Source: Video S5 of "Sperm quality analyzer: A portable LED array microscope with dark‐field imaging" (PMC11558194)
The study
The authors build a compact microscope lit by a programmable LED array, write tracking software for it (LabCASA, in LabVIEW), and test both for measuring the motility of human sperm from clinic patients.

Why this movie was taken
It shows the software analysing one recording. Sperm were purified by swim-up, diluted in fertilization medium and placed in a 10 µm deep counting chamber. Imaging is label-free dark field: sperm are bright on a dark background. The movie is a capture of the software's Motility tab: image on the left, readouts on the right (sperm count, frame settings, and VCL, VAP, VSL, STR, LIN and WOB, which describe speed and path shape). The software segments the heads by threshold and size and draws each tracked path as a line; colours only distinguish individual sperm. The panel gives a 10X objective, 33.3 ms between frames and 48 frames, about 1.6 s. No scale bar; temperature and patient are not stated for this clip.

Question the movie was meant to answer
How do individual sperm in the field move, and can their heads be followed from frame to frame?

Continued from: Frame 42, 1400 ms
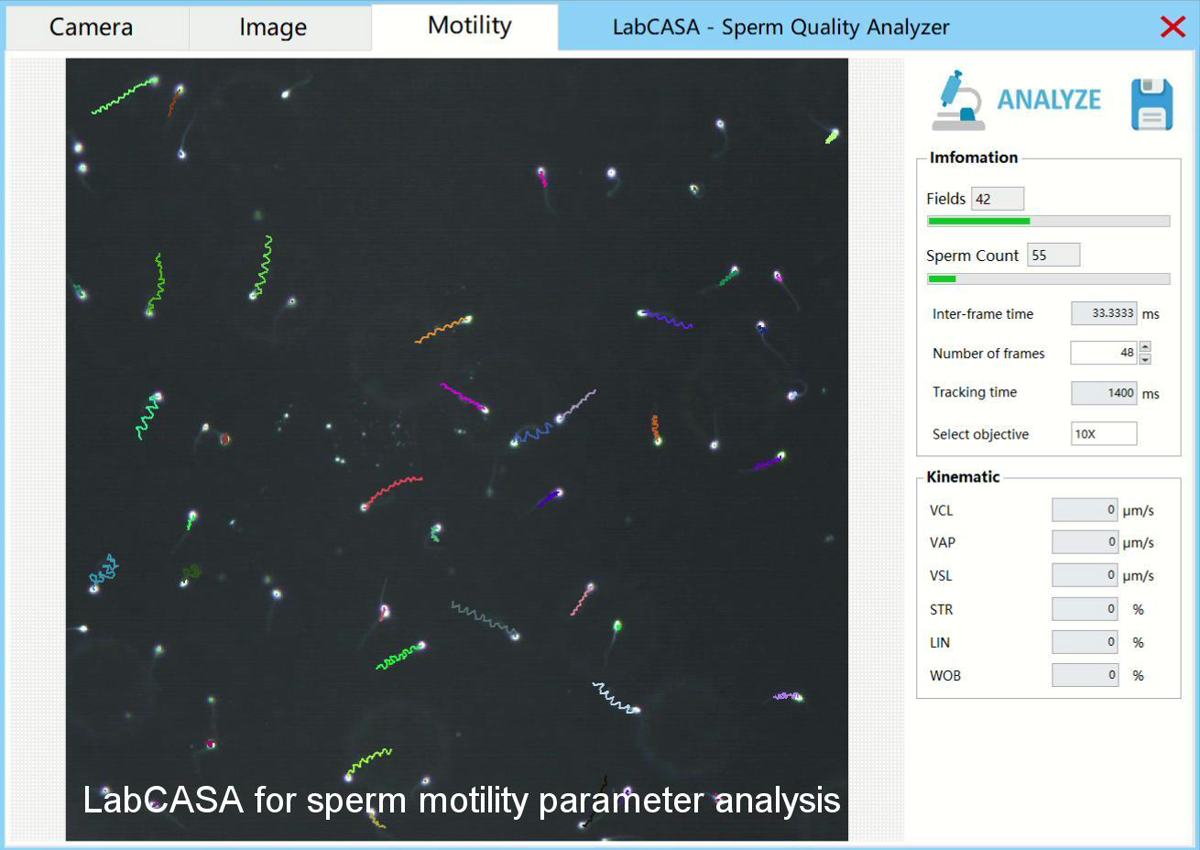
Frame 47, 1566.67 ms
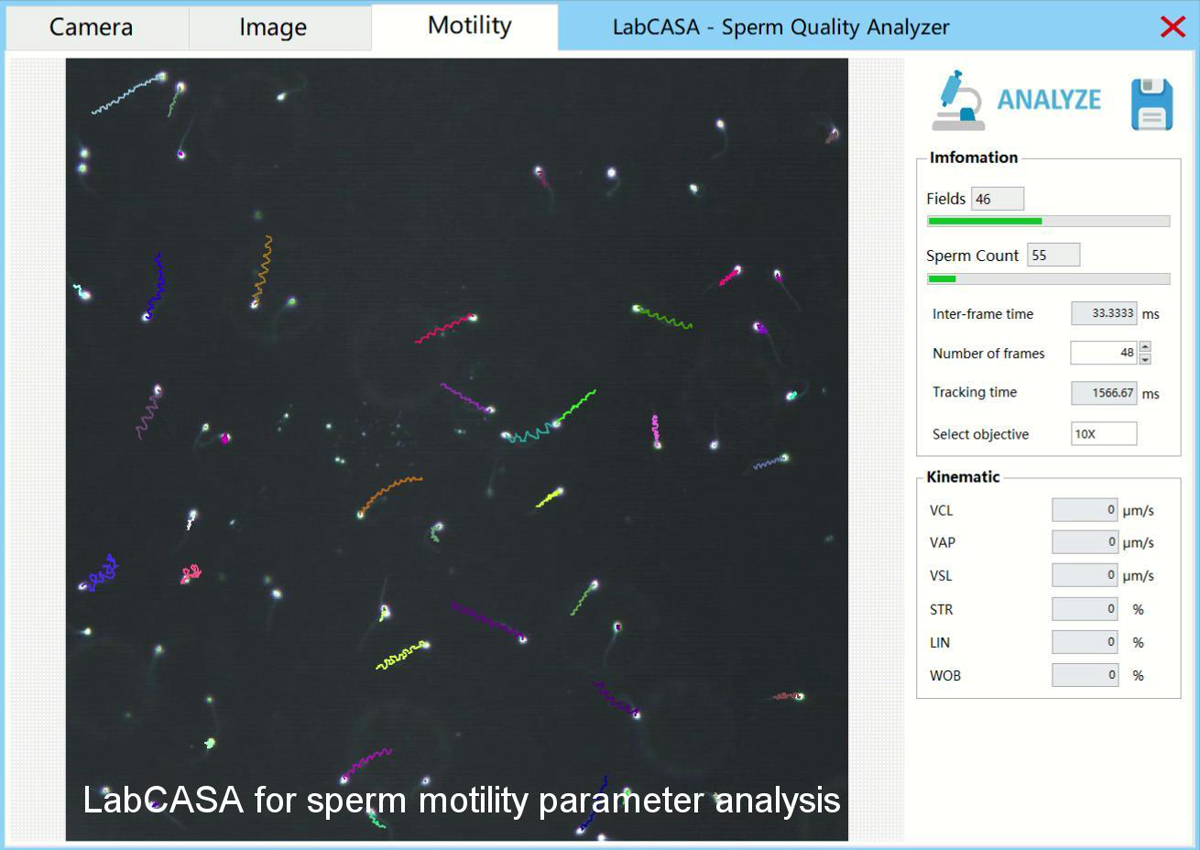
By the end of the recording the progressive sperm are still advancing at much the same pace as at the start, so their ATP supply and dynein activity have sustained the beat, though 1.6 s is too short to test fatigue. The upper-left cell adds a similar step along its straight path, at nearly 30 µm/s. The cell just below the debris keeps arcing to its left, as a lasting beat bias would predict. One of the two side-by-side sperm steps very slightly to its own left, but by much less than its usual head swing, so its overall gentle rightward bend is not reversed.

The looping cell near the left edge keeps advancing beyond its tangle, further weakening a short tether. Its neighbour's head swings back over its own path and gains little, so an irregular beat or loose attachment both remain possible.

The cells that have stayed put include two kinds: some have kept one tail shape throughout and are probably immotile, while a few, such as the lower cell of the touching pair and one left of the debris, still beat and are probably held. At the left border, a sperm that swam in has drawn up beside a motionless one. Most separate heads were followed without obvious path swaps, but kinematics still read zero, so path shapes, not measured speeds, separate these behaviours.

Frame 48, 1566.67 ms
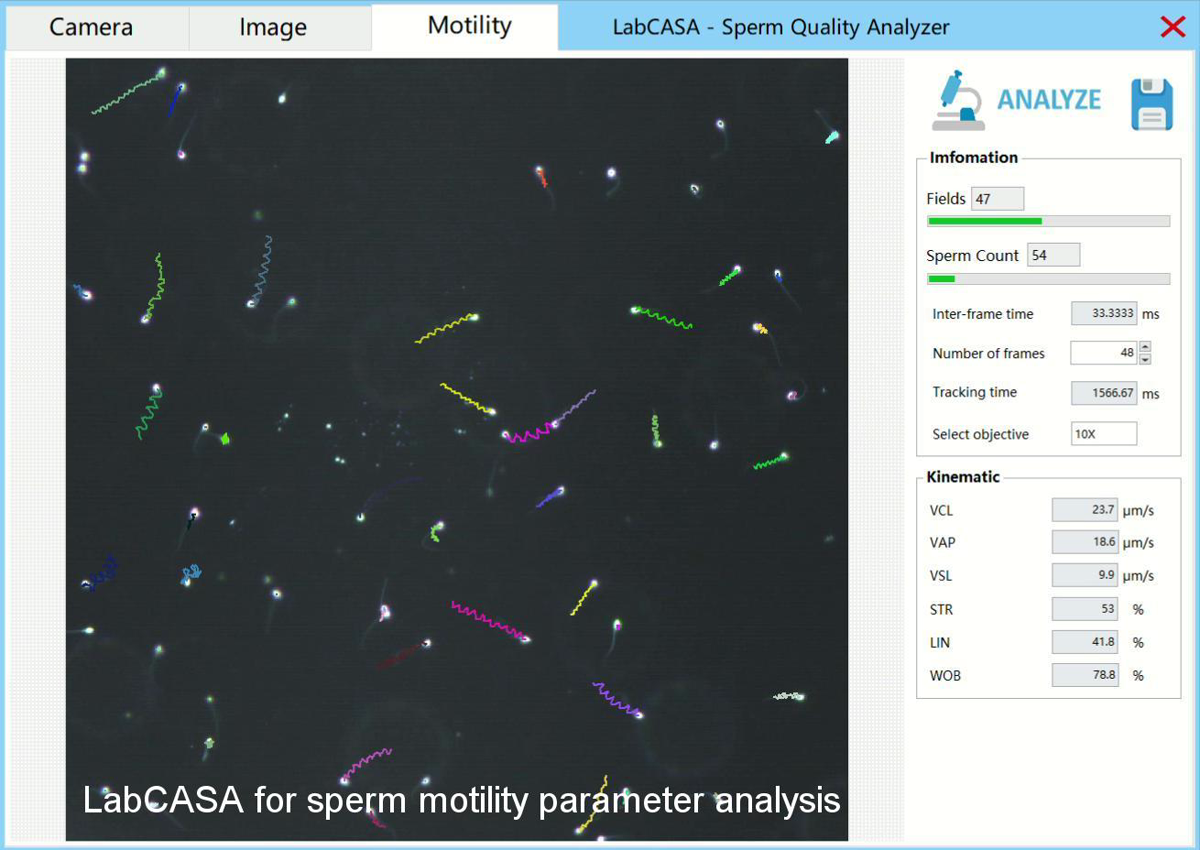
The swimming sperm advance by one more ordinary step, a little over 1 µm, although the displayed clock does not change. The gain is the first set of numbers: VCL 23.7, VAP 18.6 and VSL 9.9 µm/s. They almost certainly pool the field. By the head-length ruler, averaging every head, still ones included, gives a VSL close to 10 µm/s, whereas the clearly swimming sperm alone average nearer 18. The upper-left sperm, at roughly 30 µm/s, is about three times the pooled figure, though no single-cell value is shown.

LIN of 41.8% means less than half of the head's path becomes net progress, and it matches the ratio of the pooled VSL to VCL. The loss is greater from VAP to VSL (STR 53%) than from VCL to VAP (WOB 78.8%). Which step takes the loss depends on how heavily VAP is smoothed, which the panel does not state. If smoothing is light, VAP keeps much of the flagellum-driven head swing and STR falls even for progressive cells. Cells that wander or beat in place, such as the two near the left edge, and position jitter of still heads probably add the rest. Sampling at 33.3 ms may also miss some head swing, lowering VCL.

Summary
Human sperm swim by sending dynein-driven bending waves down an ATP-fuelled flagellum. The sideways forces rock the head while the forward push adds up over successive beats (mechanism known from other work). At 66.7 ms, scattered sperm pointed in many directions. By 266.7 ms, a subset had advanced head-first while the debris stayed put, so they were propelling themselves. By 500 ms, progressive cells left zigzags along fairly straight axes, while two near the left edge tangled their paths. Progressive cells kept swimming to 1566.7 ms at an unchanged pace, most at about 10 to 30 µm/s and the straight upper-left one at roughly 30 µm/s. Some courses bent progressively, and both tangled cells drifted slowly out of their tangles. The cells that stayed in place were of two kinds: some kept a fixed tail shape, and a few still beat, including the lower cell of a touching pair, whose head pressed up against its motionless partner between about 800 and 1200 ms. The final readout gave VCL 23.7, VAP 18.6 and VSL 9.9 µm/s, averages that blend still and swimming cells, so they describe no single behaviour.

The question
The movie answers this largely for kind of movement and partly for speed. Some sperm progress along narrow or wide zigzags, some arc, two tangle, some beat in place and others are motionless (500, 1033 and 1400 ms). Most separate heads present at the start can be followed: their tracks grow from fixed starting points to 1566.7 ms, and a sperm swimming up to the start of its wide-swinging neighbour's path causes no obvious identity swap. Following is less secure where heads touch, as in the pair, and sperm that swim in later are given no drawn path. Individual speeds are not shown; kinematics appear only at the end, without single-cell values. Where a tail is visible, live held cells can be told from those with fixed tails, but dead cannot be told from merely immotile. At 33.3 ms, sampling may miss some head swing. No manual tracking is shown to check accuracy.

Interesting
1. Two left-edge sperm make wide head swings and tangled paths, yet their mean positions drift, one steadily by about 20 µm over the clip and the other by about half that, less evenly. This argues against a fixed tether. They could have an irregular or asymmetric beat, perhaps calcium-driven, or a loose attachment. The drift is clear, the cause uncertain. High-speed imaging of the flagella on non-stick glass, with a calcium reporter, would separate these.

2. The sperm just below the debris turns about 60 degrees to its left over the clip and another lower in the field about 45 degrees to its left, while one well to the left of the debris turns about 60 degrees to its right; the upper-left cell stays nearly straight. In mouse sperm, which face of the head is turned to the glass sets the turning direction, and infrequent rolling resets it (PMC4354980); the same could explain opposite turns here. I am confident of the arcs, less so of their cause. Longer recordings in chambers of different depths, with tail tracing, would separate beat bias, rolling and wall effects.

3. Progressive sperm differ in head swing: the wide-swinging cell's head moves about 5 µm from side to side, the upper-left cell's about 2 µm. Flagellar amplitude or frequency may differ, perhaps with capacitation state. I am moderately sure, given undersampling. Filming above 200 frames per second, then staining the same cells for capacitation markers, would test this.

4. Some sperm beat without going anywhere, so low VSL does not mean immotile. They may be stuck to glass, debris or another sperm; the movie does not show which. A viability stain and a non-stick chamber would separate held from dead cells.

